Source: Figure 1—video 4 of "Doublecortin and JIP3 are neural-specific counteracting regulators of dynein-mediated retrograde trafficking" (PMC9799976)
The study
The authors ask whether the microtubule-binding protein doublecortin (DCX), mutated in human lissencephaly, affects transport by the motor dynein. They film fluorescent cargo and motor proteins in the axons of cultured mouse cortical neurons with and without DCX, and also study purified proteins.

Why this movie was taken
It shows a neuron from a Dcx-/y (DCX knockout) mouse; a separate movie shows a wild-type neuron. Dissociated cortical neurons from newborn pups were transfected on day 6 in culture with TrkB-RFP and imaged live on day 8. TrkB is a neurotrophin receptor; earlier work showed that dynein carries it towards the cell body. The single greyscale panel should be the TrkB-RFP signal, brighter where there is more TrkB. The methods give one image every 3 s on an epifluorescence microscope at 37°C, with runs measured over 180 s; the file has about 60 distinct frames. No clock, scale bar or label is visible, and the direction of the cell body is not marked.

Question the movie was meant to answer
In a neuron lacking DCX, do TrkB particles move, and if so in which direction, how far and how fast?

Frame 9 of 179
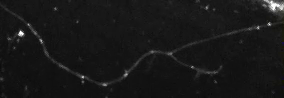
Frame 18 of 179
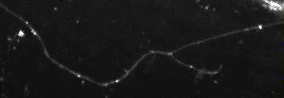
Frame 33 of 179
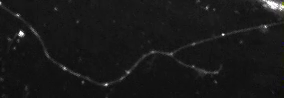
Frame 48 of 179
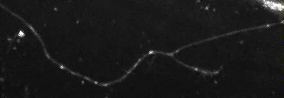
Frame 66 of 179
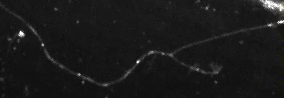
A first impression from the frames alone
Parked TrkB carriers repeatedly start moving soon after another carrier reaches them. Seen: two long-branch spots become one at frames 9-16, then one runs to the fork by 31. The parking site there empties at about 75, after a bright carrier or cluster arrives behind at 66. The leader that had stalled and slipped back (91-101) runs inward again only once the bright carrier reaches it (106-111). The elbow carrier brightens (131-132), then moves (136-138). The carrier parked at the bend from about 114 leaves with the arriving group (162-174). Inference: contact may free a tether, share motors or link cargoes so that one tows another. Chance overlap at common parking sites is the main alternative, since identity is lost while spots overlap.

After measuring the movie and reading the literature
Parked cargo does not leave more after visitors
In this one nerve-fibre movie, parked receptor particles left soon after 8 of 14 visits by another particle, no more often than they left without a visit, so the movie gives no evidence that contact sets them moving, although which particle left after an overlap cannot be seen.

The first reader saw parked TrkB carriers in a Dcx-/y axon start moving soon after another carrier reached them, and suggested that contact frees or tows them. The decisive test, knowing which carrier leaves after an overlap, cannot be run with one colour at 3 s per image. I could test timing and rates.

Timing: 2 of 5 events hold. On the long branch two carriers overlap for about 15 s, then one runs and one of similar brightness stays, so the runner may be the visitor. At the elbow an arrival is followed within about 9 s by a departure, but an earlier arrival was followed by none for about 24 s. Three fail as described. The second long-branch departure came while the bright carrier was 9 px or more away. The stalled leader jumped inward when the cluster was still 26 px behind, and afterwards one carrier ran outward. At the bend, site brightness after the group passed (1574, 1683) matches the parked carrier before (1515-1903) and exceeds the mostly 400-600 of the empty site, so a similar carrier is still there.

Rates: 13 of 21 parked episodes ended with no recent contact. An end followed 8 of 14 contacts within 4 images, against 58% of contact-free frames; shifted contact times predict 10. Other windows, thresholds and radii agree. None of the three other TrkB movies shows an excess (2/15, 1/11, 6/17). Simulated strong release is recovered by the same measurement (0.89 vs 0.40).

Limits and contrary evidence: 14 contacts cannot exclude a weak effect. An exchange, in which the visitor takes the place of the parked carrier, would not count as a departure. Contacts are followed by slightly fewer ends than chance; I do not read this as suppression. In wild type, spots at 3 of 4 inspected sites stay after a carrier reaches or passes them, but the fourth dims just after the passage.

The most economical reading, at about 80%, is that carriers share parking sites, restart without visitors, and pause at or pass through the same places; what makes the sites is untested. The source paper appears to plot these tracks in Fig. 1D, and the TrkB panels I opened in Figs 1-4 do not analyse encounters. The nearest paper opened, on other axonal vesicles, reports shared pause sites, joint movement and pause duration unaffected by a second vesicle. Nothing new is established for this one neuron.

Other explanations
Contact frees, tows or shares motors with the parked carrier: for, elbow t42-45 and long branch t5-10, and possibly the dimming at WT s~54; against, 0 of 4 movies show an excess and 3 of 5 described events fail. About 6% as a frequent mechanism; rare or exchange-type cases not excluded.
Carriers physically linked as a convoy (frames 97-178): for, bright spots travel close together; against, they split and regroup, and one runs outward. About 10% that some are linked; not testable here.
Site effect making carriers stop and start at the same places: part of the best reading, not separately tested.
Display or file artefact: repeated frames are display only, drift at most 0.4 px; clipping affects merged bright spots. Under 3%.

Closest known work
PMC3103415 (opened by passages), nearest: synaptic and active-zone vesicles in axons share pause sites, sequentially and at once, and sometimes move together. Meeting the other type raises the chance of pausing and does not change pause duration (101 vs 94 s; 100 vs 81 s, reported as unaffected). Differs: two colours, other cargo, 10 s per image, no DCX.
PMC10645962 (opened by passages): COS-7 cargo show jams, pairs with a 'tractor', collective migration and reversal on head-on collision. Differs: not axons or TrkB.
PMC9008462 (opened by passages): BDNF particles in sensory axons stop and later resume; close pairs sometimes travel together. No contact-restart test in the passages.
PMC4674899 (opened by passages): endosome stalls under tether load; different question.
PMC7873188 (abstract only): vesicle pausing at microtubule ends.
Left as new: nothing established; only an untested possibility for TrkB in Dcx-/y axons.

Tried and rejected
Thresholds 22-40 and radii 6-12 px and windows 1-6 images: no excess in the main movie. Shortest window: WT + JIP3 4/17 vs null 3.8 and shRNA 1/11 vs 0.8, i.e. equal to chance. WT count differs slightly between runs (1/13 in a check) because of a small difference in the episode code. Flux bookkeeping to tell who left the bend failed: total flux fell from about 9000 to 6700, perhaps by clipping, so only site flux is used. Tow at s=134 (frames 91-110): a bright and a faint spot part in opposite directions, as in a crossing. DIC movies not opened (different label). Not run: identity test (needs two colours, faster imaging), position-matched restart rates (too few episodes per site).

